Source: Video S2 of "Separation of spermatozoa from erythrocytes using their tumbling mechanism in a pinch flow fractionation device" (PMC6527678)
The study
The authors test a microfluidic chip for processing testicular biopsy samples, in which a few spermatozoa lie among many erythrocytes. Boar spermatozoa (about 45 µm long, head 4 µm wide) stand in for human ones; erythrocytes (about 8 µm across) come from donor blood. Imposed flow carries the cells; room temperature prevents swimming.

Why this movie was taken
To watch both cell types pass from the pinched section (nominally 50 µm wide, 125 µm long) into the abruptly broadened section (2500 µm wide). Unstained cells, high-speed camera, 10× phase contrast. Two inlets, sample and buffer, join at left; the cell-filled lower one appears to be the sample inlet. Flow runs left to right through the pinch. The authors say an arrow marks the spermatozoon. Recorded at 1,000 frames per second, played 67 times slower; no printed clock. Scale bar 200 µm. The exact cell mixture is not stated.

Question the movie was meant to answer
How do erythrocytes and a spermatozoon move through the transition, and where does each travel relative to the side wall afterwards?

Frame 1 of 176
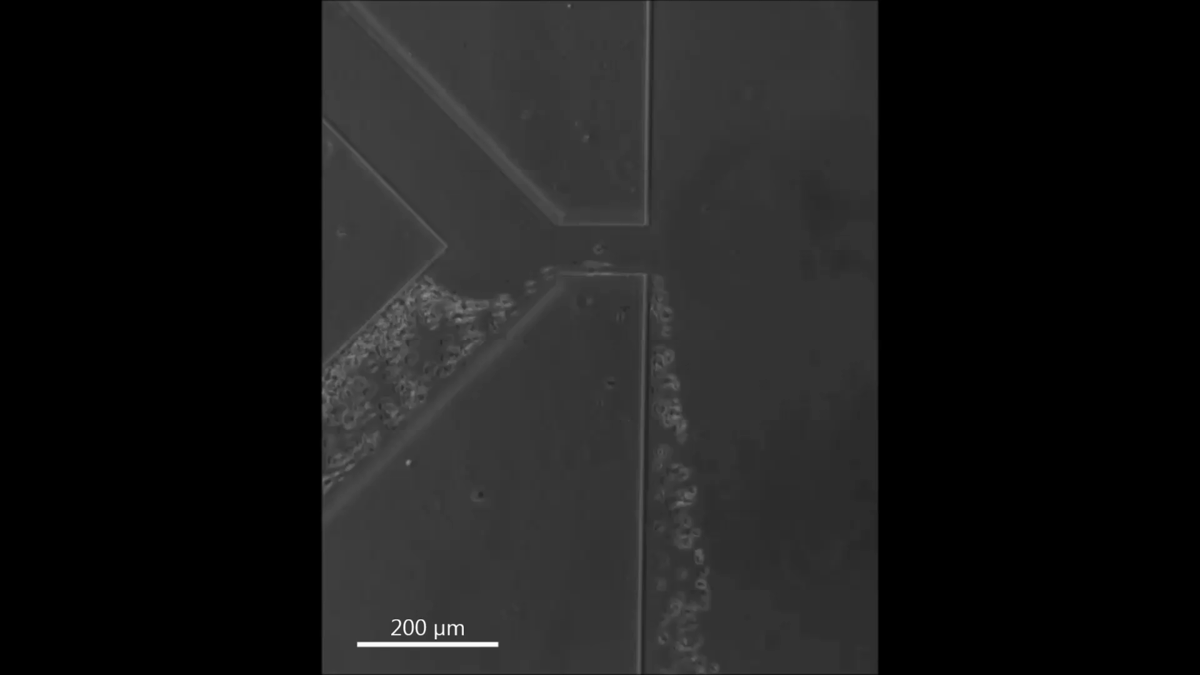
Two passively carried cell types are about to be sorted by shape and size. Erythrocytes are flexible, anucleate discs whose haemoglobin-rich cytoplasm gives phase contrast without stain; boar spermatozoa are long cells with a flattened head and a flagellum that is idle at room temperature. In pinched flow fractionation, cell-free buffer presses the sample against one wall. A cell's effective size and orientation set how near its centre can come to that wall, and so which laminar streamline it follows; the broadening then magnifies small differences. The test is whether a slender spermatozoon, which may align or tumble, leaves on a different path from the discs.

Flow already seems established. Erythrocytes crowd the sample inlet, narrow to a thin file at the pinch entrance and, past the exit corner, turn sharply along the adjoining side wall. Their band widens to roughly 25–100 µm from that wall downstream, a spread probably reflecting disc orientation, cell crowding and imperfect pinching. Inside the pinch, a thin form roughly 45 µm long lies along the sample-side wall. Its length suits a spermatozoon, but smeared erythrocytes could look similar, and no arrow yet identifies it. A rounder body nearer mid-channel could be a stray erythrocyte or something stuck to the chip.

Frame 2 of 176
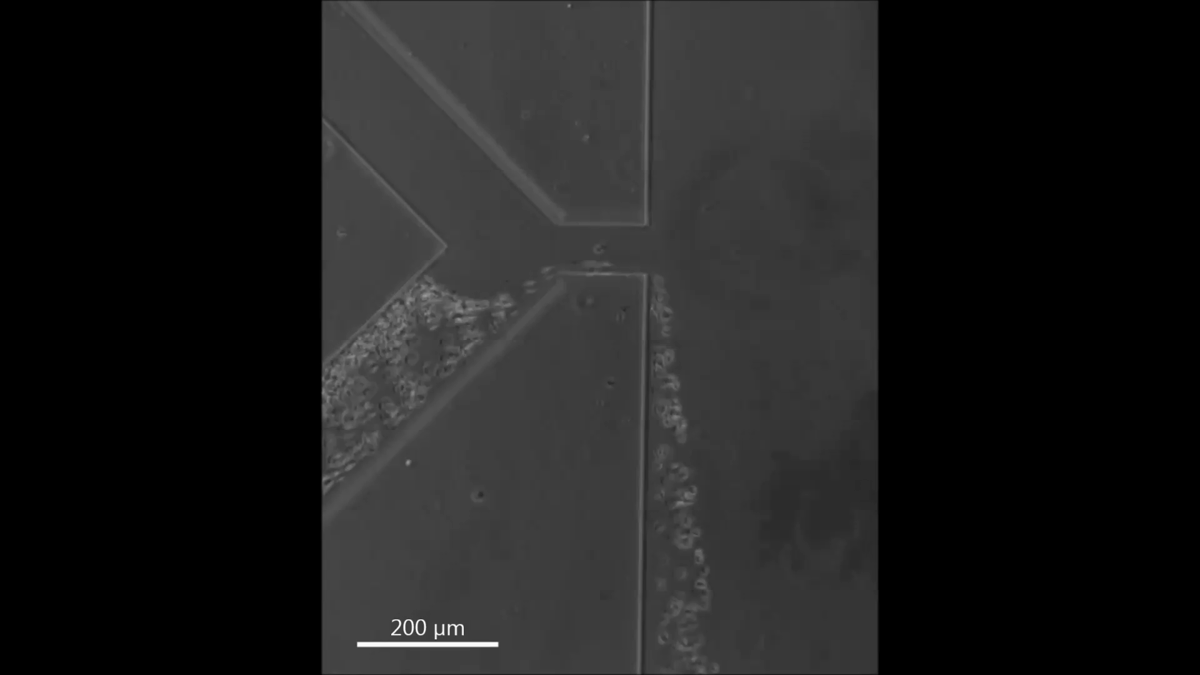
No erythrocyte, nor the long thin form in the pinch, has advanced at all, because this is the same recorded moment shown again. Playback at 67 times slower gives each 1 ms image two frames of the file, so the stillness says nothing about the flow and gives no limit on cell speed.

The earlier impression of established flow therefore still rests on how the cells are arranged: crowded in the sample inlet, in single file at the pinch entrance and strung along the side wall past the exit.

The slender form remains a candidate spermatozoon, still unmarked. The rounder body's stillness does not show that it is stuck, because every cell is equally still. Nothing here yet tests whether the two cell types take different paths.

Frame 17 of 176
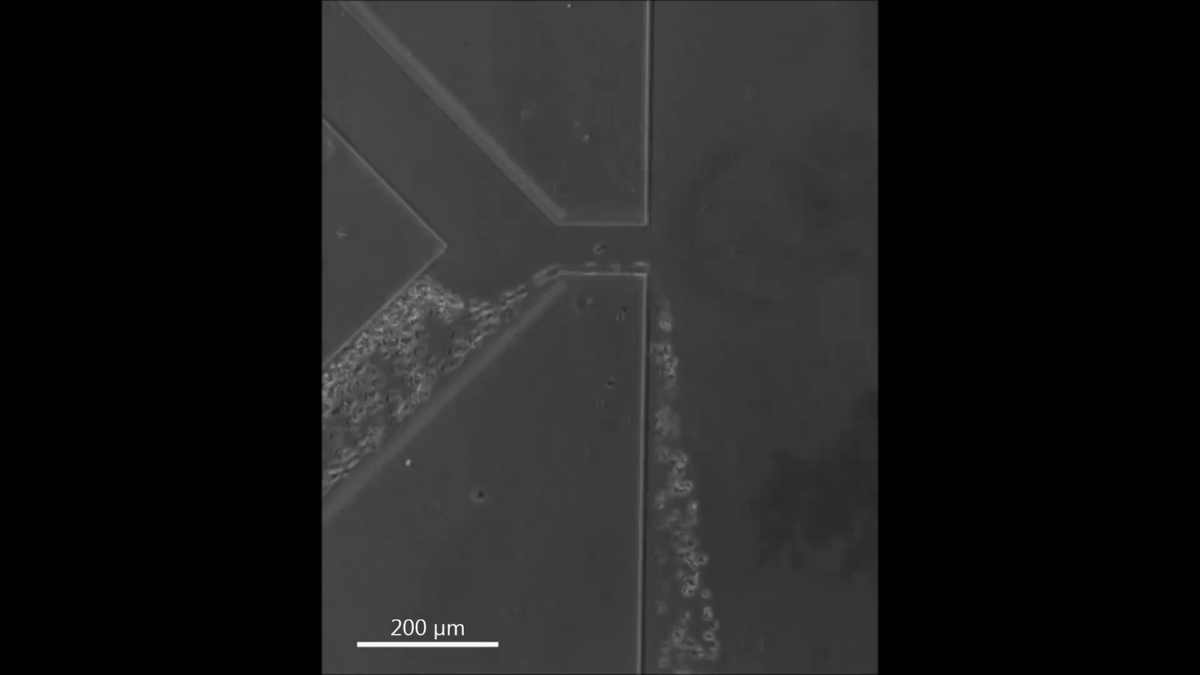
Flow is now carrying erythrocytes through the pinch, and it does so in bursts. Small groups break from the crowded inlet. The file just upstream of the pinch thins around frame 9 and refills by frame 17, when a cell-poor stretch lies just past the exit, probably the same gap carried through. Cells already along the side wall keep drifting downstream in their band, more slowly as the flow spreads.

In the converging section, erythrocytes line up as short streaks parallel to the sample-side wall. Past the exit they look rounder again. Accelerating, shearing flow probably turns the discs edge-on and may stretch them, though motion blur also lengthens fast cells.

The pinch now holds separate bodies roughly 15–20 µm long, which fits blurred or paired erythrocytes. No cell about 45 µm long visibly emerges, weakening the earlier spermatozoon candidate. The rounder mid-channel body stays put as cells pass, so it is probably stuck to the chip.

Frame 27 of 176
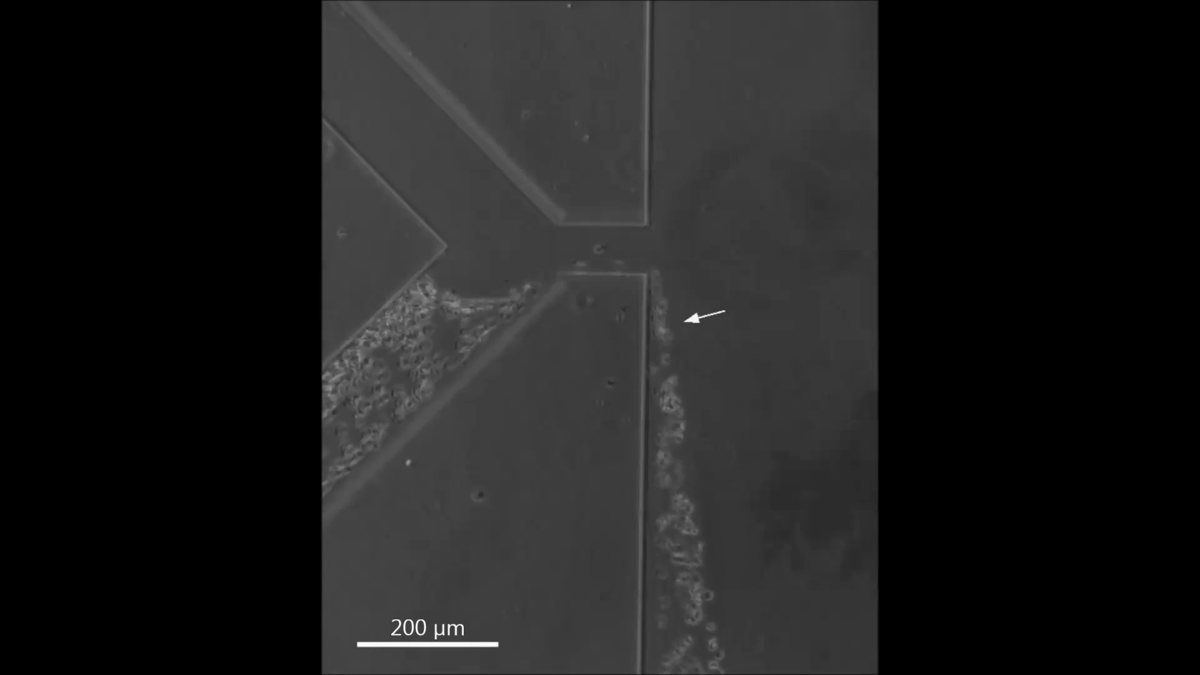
The authors' arrow now follows one cell, presumably the spermatozoon, as flow carries it out of the pinch and round the exit corner. Between frames 24 and 27 the arrow covers roughly 90 µm in about 2 ms, each recorded image filling two frames. Cells farther down the band move several times more slowly because the same flow spreads over a larger cross-section. The arrow's tip ends about 70 µm along the side wall and 55–60 µm from it, whereas the erythrocytes alongside lie roughly 15–35 µm off, so the marked cell may already ride outside them. No head or flagellum stands out at the tip, so its exact position and orientation are unresolved.

The slender form seen in the pinch at the start left long before this cell arrived, so it was not the marked one.

Upstream, a thin, straight strand now lies along the sample–buffer boundary, probably aligned by converging flow. It could be another spermatozoon or erythrocytes drawn into a row.

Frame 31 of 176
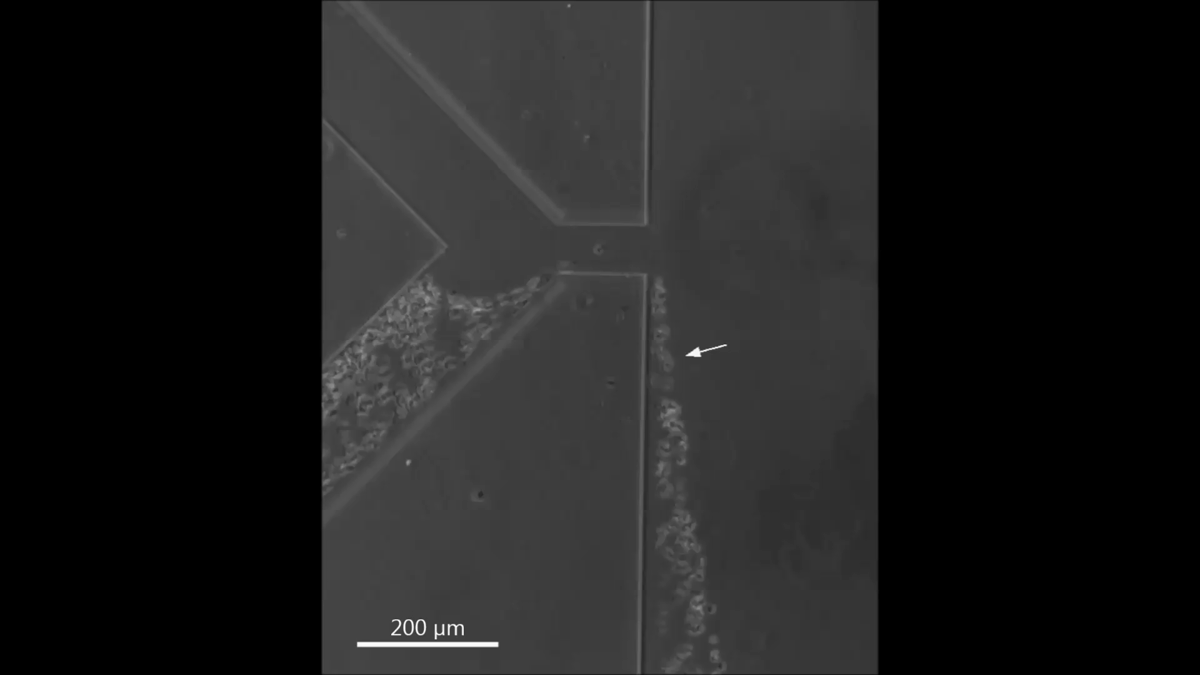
The marked cell shows itself for a moment, outside the erythrocytes. Around frame 29 a compact fleck under 10 µm long lies just ahead of the arrow's tip, about 115 µm past the exit corner and 57 µm from the side wall, where the erythrocyte band ends near 45 µm. Its size suits a spermatozoon head, perhaps caught at an angle that scatters light strongly, but no flagellum is resolved and it stands out in only one recorded image, so debris remains possible.

As the flow fans out, it slows this cell: the arrow covers about 50 µm in 2 ms, against 40–50 µm per millisecond while leaving the pinch. The erythrocytes inside it slow too and bunch together. A slanted, elongated body about 30 µm from the wall, probably two overlapping erythrocytes, travels roughly 45 µm and gains about 10 µm on the cluster ahead.

Upstream, the straight strand has broken into short oval bodies filing toward the pinch, which favours aligned erythrocytes over a second spermatozoon. Accelerating flow probably pulls such a row apart, the reverse of the bunching past the exit.

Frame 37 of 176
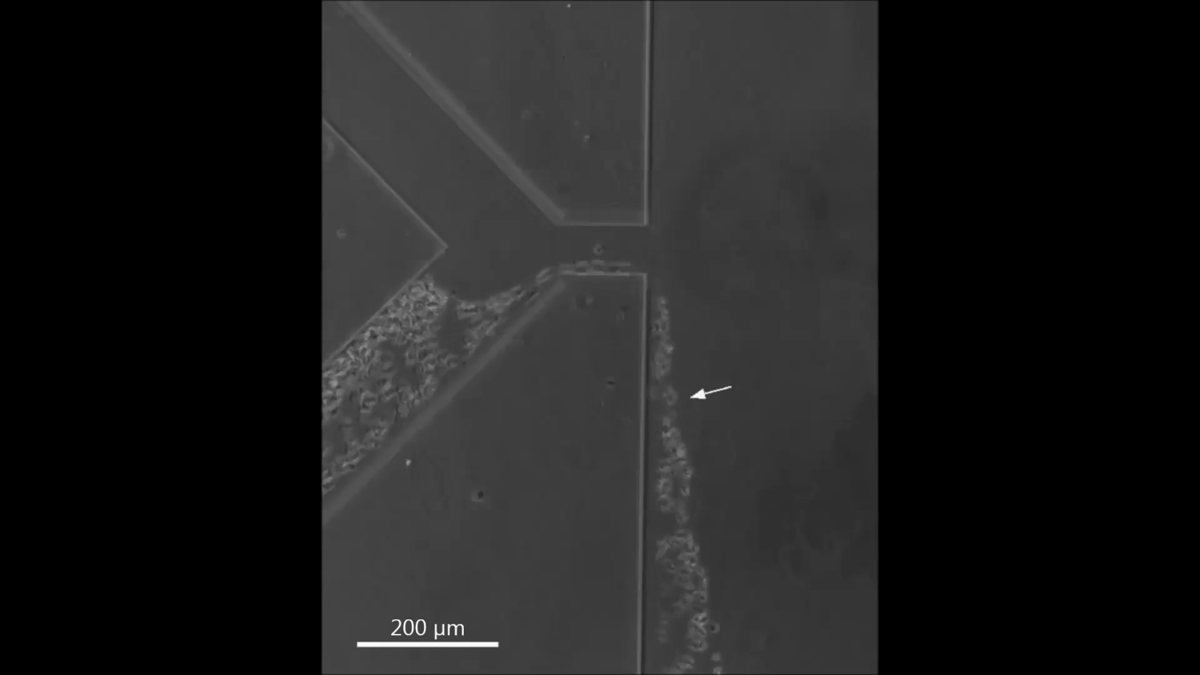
The spreading flow keeps slowing both the marked cell and the erythrocytes inside it, but the marked one goes faster. The arrow advances roughly 60 µm in these 3 ms and ends about 65 µm from the side wall; the compact erythrocyte body nearest it, about 35 µm off, covers roughly 50 µm, slowing slightly to about 16 µm per millisecond. Liquid farther from a wall flows faster, so this fits the marked cell riding an outer streamline, although only the faintest trace shows at the tip and its orientation is unresolved.

The compact body has changed from a slanted outline to a rounder one with a faint companion nearer the wall. Two erythrocytes drifting apart or turning would look like this. It closes on the cluster ahead, as expected in decelerating flow.

A new burst of erythrocytes has meanwhile filled the pinch as streaks about two rows deep along the sample-side wall. The outer row enters different streamlines from the inner one, so crowding probably widens the erythrocyte band, blurring sorting by size.

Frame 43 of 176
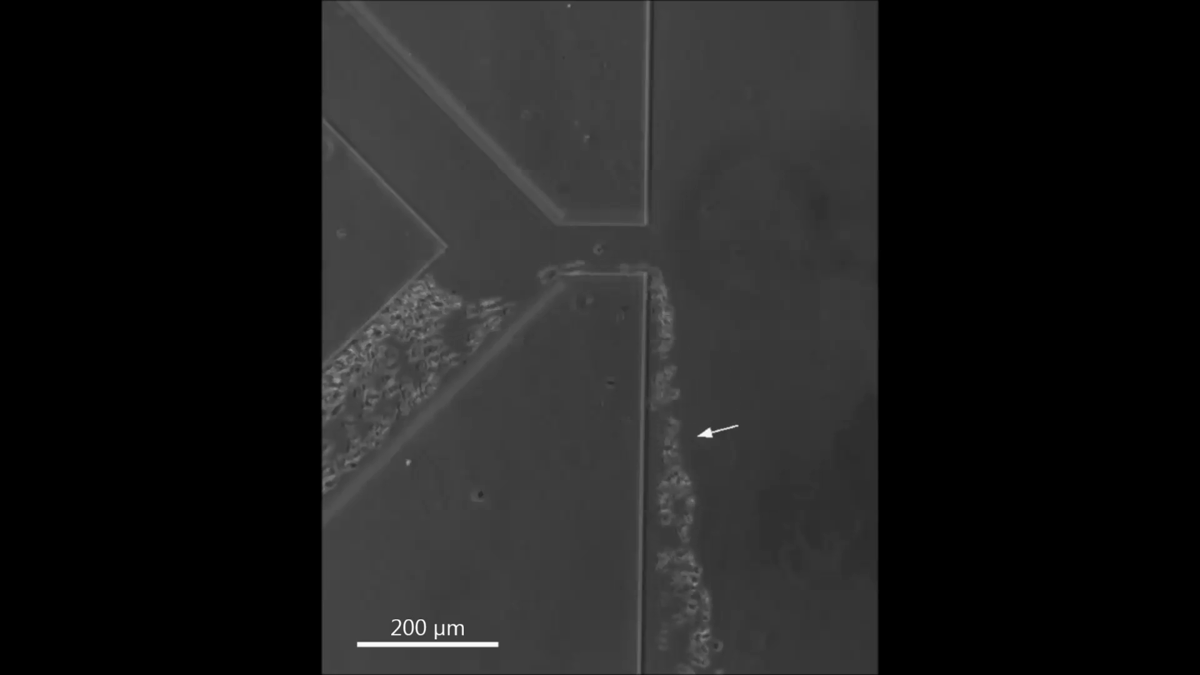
Decelerating flow packs the erythrocyte train while the marked cell keeps to faster liquid outside it. The arrow advances about 55 µm in these 3 ms and ends near 75 µm from the side wall, overtaking the compact erythrocyte body once level with it, which covers only 40–45 µm at 35–40 µm from the wall. A faint trace just ahead of the arrow's tip, near 90 µm from the wall, is barely above background, so the path still rests mostly on the mark.

Erythrocytes ahead of the compact body cover about 30 µm and those behind about 60 µm, so both gaps close. It stays distinct until frame 41, then blends with its neighbours.

The two-row burst has rounded the exit corner, its streaks becoming rounder cells about 10–40 µm from the wall. That band is no clearly wider than the previous group's, so my suggestion that crowding widens it is not yet supported. Behind the burst, the feeding file breaks into separate bodies, leaving another gap at the pinch entrance.

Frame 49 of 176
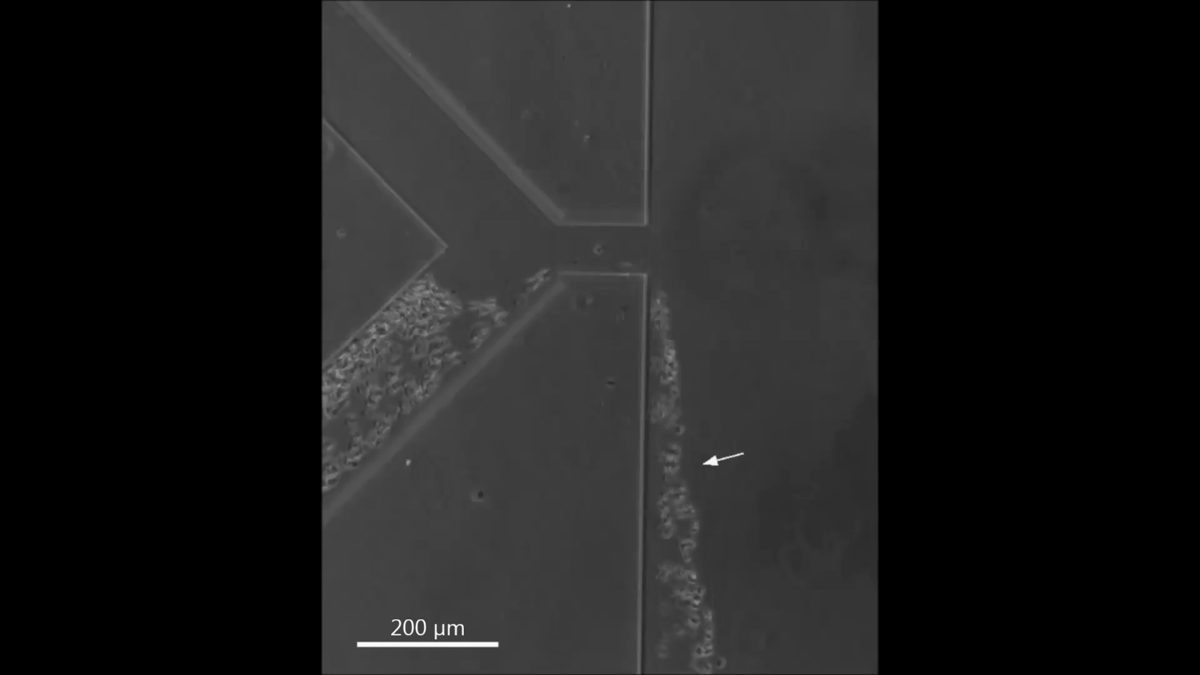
The decelerating stream is compressing the erythrocyte cluster inside the marked cell's path. The cluster's trailing end advances about 40 µm in 3 ms but its leading end only about 20 µm, so it shortens from roughly 65 to 50 µm, still separated from the slower erythrocyte chain ahead.

The cluster is centred about 40 µm from the side wall, and just behind it a rounder, probable erythrocyte lies near 50 µm. The arrow's tip is at about 85 µm, well outside both, and covers about 40 µm, faster than the cluster as a whole. The marked cell is therefore unlikely to be in this cluster. Only a weak trace appears beside the tip, so no head or flagellum is resolved.

Behind them, the burst's cells close up into one nearly continuous train, while the gap reaches the pinch and leaves it almost empty. A new erythrocyte packet breaks from the inlet and accelerates from about 20 to 40 µm per millisecond, which is how converging flow separates groups that later bunch.

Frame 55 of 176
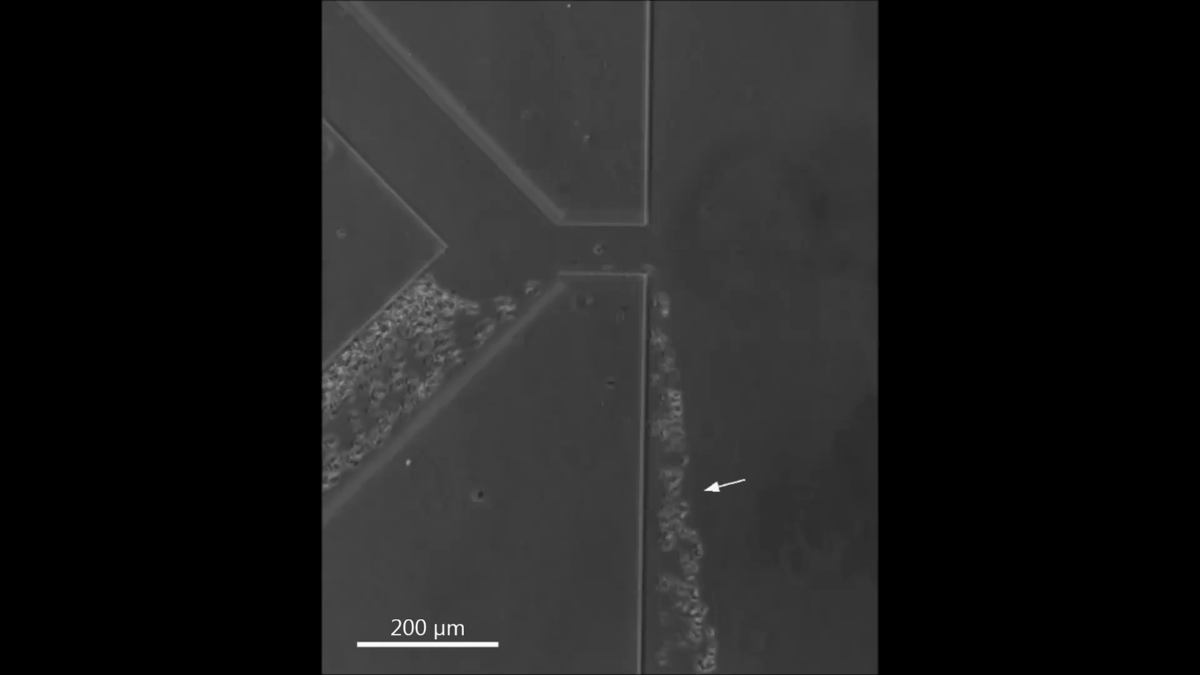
The flow carries a short erythrocyte packet through the pinch while it keeps slowing and crowding the cells downstream. The packet seen at the pinch entrance stretches into separate streaks hugging the sample-side wall by frame 51, its first cells round the exit corner by frame 53, and by frame 55 they are centred about 20 µm from the adjoining side wall. Stragglers still in the pinch stay near the same wall, as expected if buffer is pinning them there.

The erythrocyte cluster advances about 35 µm, near 12 µm per millisecond, while the chain ahead covers only about 20 µm, so their remaining gap almost closes. The cluster is still centred about 40 µm from the wall, and the rounder, probable erythrocyte behind it drifts out to about 55 µm. The arrow advances about 40 µm with its tip near 86 µm, beyond all of these. Nothing clear shows at the tip here, so the marked cell's outer path rests on the authors' mark. In the burst behind, ring-like outlines suggest some erythrocytes are now seen face-on.

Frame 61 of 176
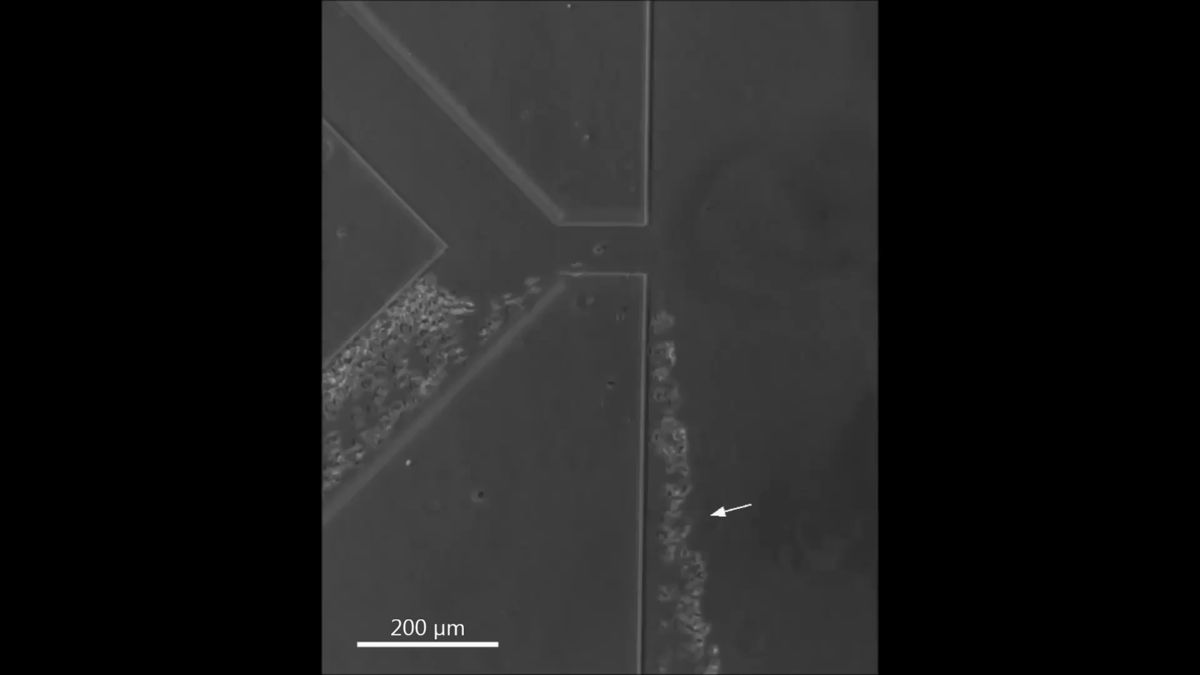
The slowing flow now packs the latest bursts onto the cluster ahead, so separately released erythrocytes become almost one train. The arrow advances about 35 µm in 3 ms, the rounder erythrocyte behind the cluster about 42 µm and the burst's outer cells up to about 60 µm, closing the gap between burst and cluster.

A short, slanted body at the cluster's outer edge, about 55–60 µm from the side wall, is probably an edge-on erythrocyte: at roughly 20 µm it is too short for a whole spermatozoon, and it lies well inside the arrow's tip, which points about 95 µm from the wall. No body is distinguishable at the tip itself, so the marked cell's path again rests on the mark.

Stragglers have rounded the exit corner, emptying the pinch. By frame 61 the next erythrocytes enter it, accelerating from about 12 to 28 µm per millisecond and staying beside the sample-side wall, consistent with continued pinching by buffer.

